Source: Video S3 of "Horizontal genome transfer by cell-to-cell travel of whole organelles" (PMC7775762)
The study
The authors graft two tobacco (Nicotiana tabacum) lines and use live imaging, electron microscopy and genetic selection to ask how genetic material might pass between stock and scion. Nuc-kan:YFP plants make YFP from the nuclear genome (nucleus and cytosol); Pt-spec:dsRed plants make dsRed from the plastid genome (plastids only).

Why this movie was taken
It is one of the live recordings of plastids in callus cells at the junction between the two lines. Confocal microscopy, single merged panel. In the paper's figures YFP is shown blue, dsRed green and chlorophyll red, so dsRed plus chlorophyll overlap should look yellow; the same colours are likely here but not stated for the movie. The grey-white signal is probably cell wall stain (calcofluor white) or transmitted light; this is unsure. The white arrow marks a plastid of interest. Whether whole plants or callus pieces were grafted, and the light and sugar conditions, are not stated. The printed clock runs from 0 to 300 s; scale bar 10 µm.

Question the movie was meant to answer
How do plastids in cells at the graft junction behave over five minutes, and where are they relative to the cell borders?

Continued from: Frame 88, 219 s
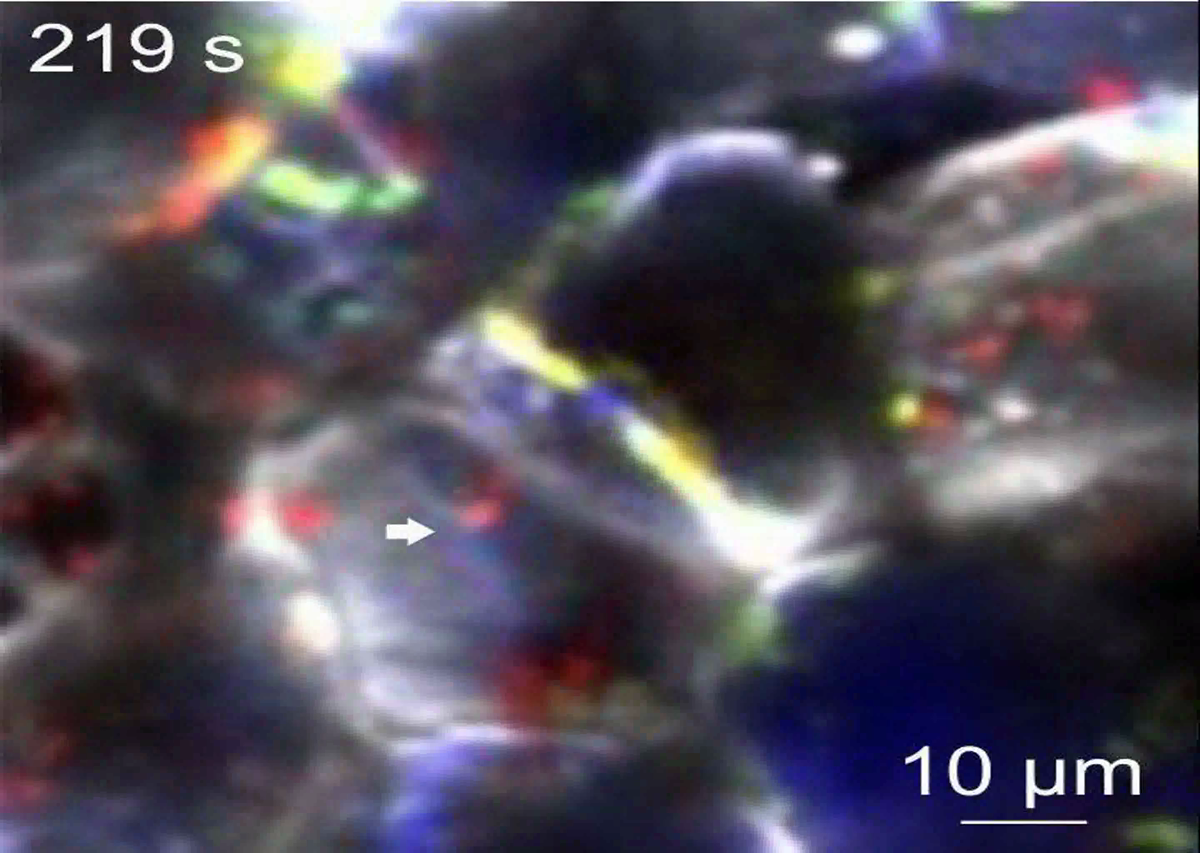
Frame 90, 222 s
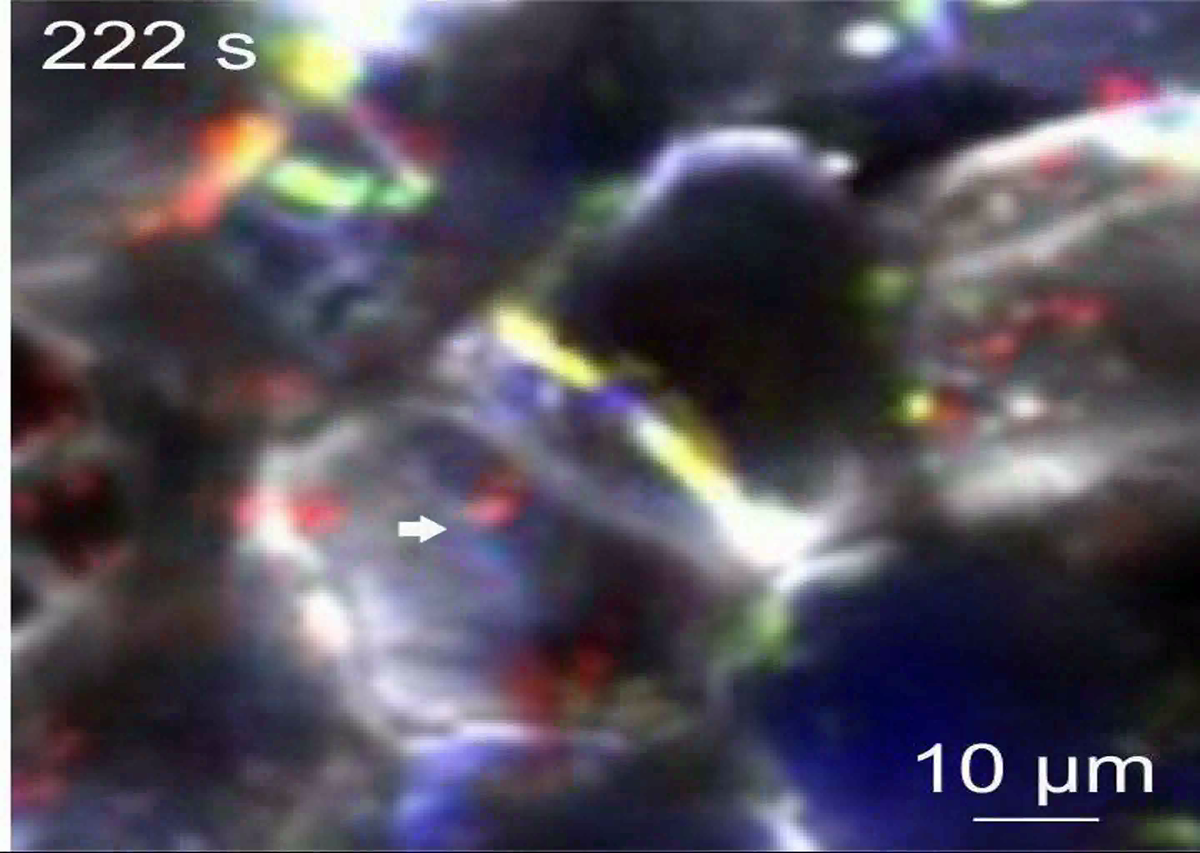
The plastids at the junction hold their places over these 3 s, and the marked plastid does not come back into view. The whole picture jumps sideways, but the arrow and scale bar jump with it, so this is a shift of the video panel and not cell or plastid movement. Relative to the cell borders, the flattened dsRed plastids along the large cell and the chlorophyll-only plastid at the arrow are where they were.

No dsRed reappears in or around that chlorophyll-only plastid, so the marked plastid has not made a quick return to this plane. Its absence still fits a position above or below focus, but says nothing about which side of the wall it is on.

Below the cluster farther along the junction, the ring-like plastid's weak dsRed dips slightly in the shifted picture, while the small spot beside it and the bright plastids above keep theirs. So small a dip, in a single image, is no more than signal fluctuation.

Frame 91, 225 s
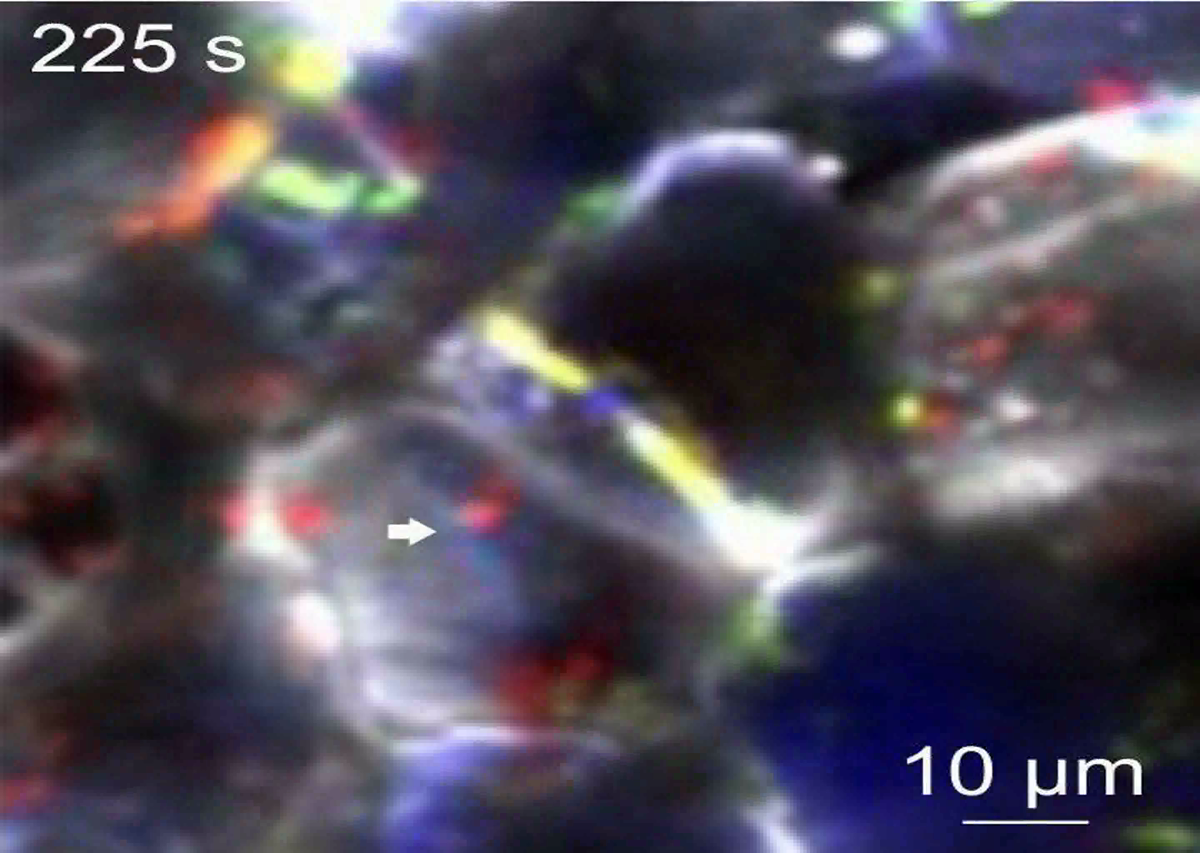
The plastids at the junction stay where they were over these 3 s, and the marked plastid remains out of view. The picture slides back sideways with its arrow and scale bar, so this is again the video panel moving and not the tissue. Measured against the cell borders, the flattened dsRed plastids lining the large cell, the paired dsRed plastids in the cluster and the chlorophyll-only plastids all hold position, with only flicker-sized changes in outline.

The chlorophyll-only plastid at the arrow still shows no clear dsRed, about 9 s after the marked plastid's signal was lost. The marked plastid has therefore not made a brief dip and return. It is probably resting, or has moved on, in cytoplasm above or below this plane. The continued absence of dsRed in its neighbour gives no support to fusion or content exchange, and leaves open which cell holds the marked plastid.

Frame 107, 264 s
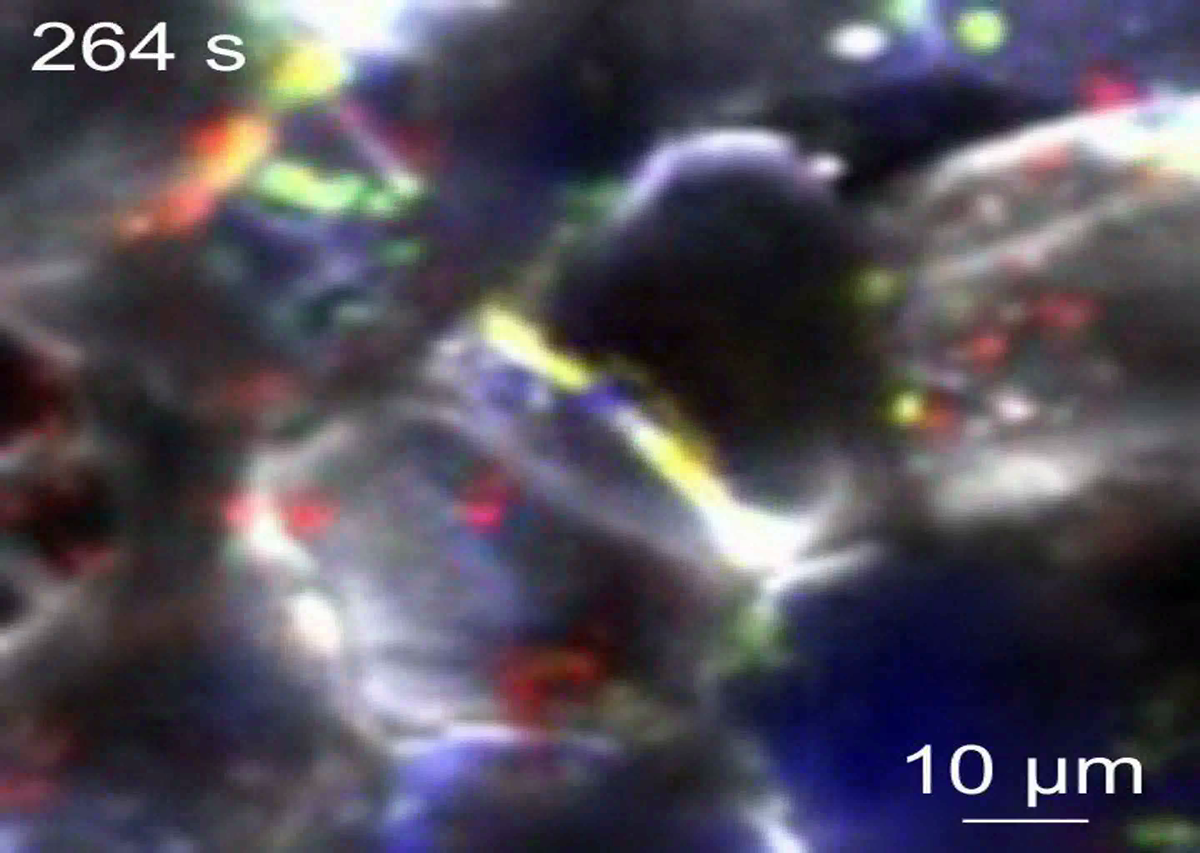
The marked plastid stays out of this plane for another 39 s, so it has probably settled in, or travelled on through, cytoplasm at another depth. Its chlorophyll-only neighbour keeps its place and gains no lasting dsRed: a faint tint around 243 s is gone by 252 s and is no more than flicker. Fusion or content exchange therefore remains unsupported, and which cell holds the marked plastid remains unknown.

Elsewhere, motility is local and slow. Beyond the large cell, a round plastid with dsRed and chlorophyll, about 3 µm across, moves 1–2 µm into view beside YFP-like haze, mostly after 243 s, probably by actomyosin transport or local flow. Below the paired dsRed plastids, a small dsRed body reappears by 264 s, supporting the view that such bodies fade by leaving focus. Chlorophyll-only plastids deep in the neighbouring cell shift into a hooked outline, by turning or rearranging. The flattened border plastids stay put, probably anchored or wedged.

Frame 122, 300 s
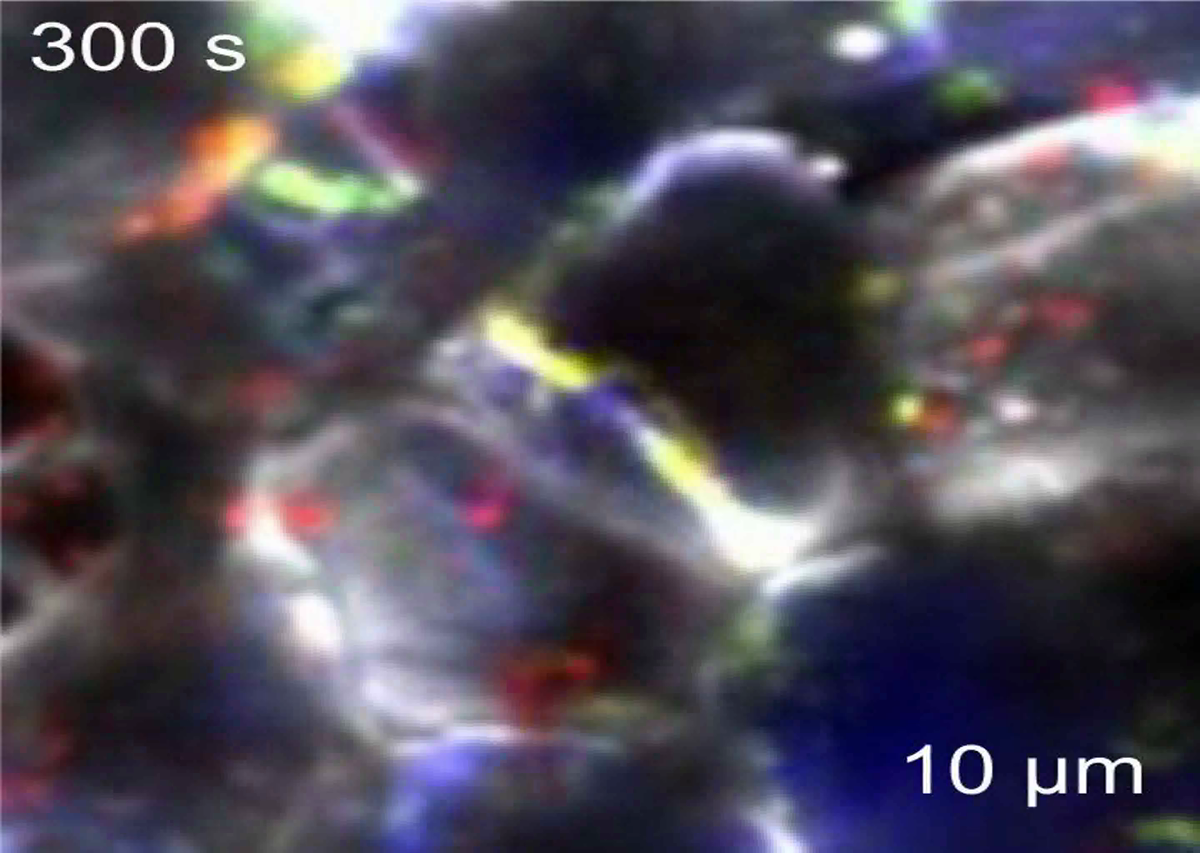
A single plastid beyond the large cell is now the most mobile, and it deforms as it travels. The round body with dsRed and chlorophyll stretches into a bent, lobed rod by about 276–282 s, turns, and moves 5–6 µm toward the edge of the YFP-like haze, fastest between about 276 and 294 s, before dimming by 300 s. At roughly 0.25 µm/s during that run, this is slower than the marked plastid's burst, but its directed course fits actomyosin pull or slow streaming. The dimming probably means it is leaving focus.

The small dsRed body below the cluster fades from 267 s and is gone by 276 s, probably for the same reason. The paired dsRed and flattened border plastids stay put.

The marked plastid does not return, and its chlorophyll-only neighbour gains no dsRed. The recording therefore ends with evidence that junction plastids are mobile and deformable, and that one apparently passed a cell outline. Without other focal planes or a resolved wall opening, it cannot establish transfer between cells.

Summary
Callus cells of two tobacco lines meet at this graft junction. Their plastids either hold position, probably anchored or wedged between vacuole and wall, or move through thin cytoplasm, probably on actomyosin or in streaming. At 0 s the marked plastid, carrying dsRed and chlorophyll, lies in a narrow strip beside the border of a large cell, next to YFP-like signal. It creeps, then steps about 2 µm along that strip by 42 s, contracts against a border plastid by 78–97 s, swings back off it from about 100 s, and separates as a simple rod by 127 s. Between about 150 and 171 s it travels roughly 11 µm, averaging 0.75 µm/s in its fastest 9 s, past a pale boundary and into a neighbouring cell's outline. There it stops against a chlorophyll-only plastid. Its dsRed fades mostly after 192 s while creeping around that neighbour, is gone by about 216 s, most likely because it leaves focus, and does not return. A dsRed rod in the cluster farther along fades out between about 189 and 207 s. From 264 to 300 s another plastid deforms and moves more slowly. The flattened border plastids stay put throughout, so the tissue itself is not drifting.

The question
The movie answers partly. It clearly shows that behaviour differs among junction plastids: most hold position while a few move in bursts and change shape (109 s; 264–300 s). It shows location less well. The marked plastid starts in the strip beside the border (0 s), lies across the pale boundary at about 150–162 s, and afterwards rests within the neighbouring cell's outline (183–201 s). The boundary stays fixed and runs into the bright cell corner, so it is probably a wall. This fits movement between cells, the reading given in the study's own video legend, but also passage above or below the wall within one cell. No opening is resolved, and the plastid disappears by about 216 s. Taken alone, the movie suggests transfer but does not prove it.

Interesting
First, the marked plastid stretches, contracts and recovers a rod shape before its fast run (30–145 s). A soft plastid might squeeze through narrow spaces. I am fairly sure it deforms, though overlap with the border plastid made most of the branched outline at 109 s and may explain part of the contraction; the link to crossing is a guess. Fast z-stacks with an envelope marker, with and without latrunculin, would test it.

Second, the marked plastid touches a border plastid and later a chlorophyll-only plastid without visible dsRed transfer, suggesting that contact need not mean fusion. I am moderately sure, because dilution or stacking in depth could hide exchange. Photoconverting a stromal protein in one plastid would test it.

Third, plastids differ in their dsRed-to-chlorophyll balance: some show dsRed with little chlorophyll. In the dsRed line this could mark dedifferentiation, perhaps linked to motility. The difference is clear, its cause is not. Ratio imaging with single-plastid tracking, followed by electron microscopy, would test it.

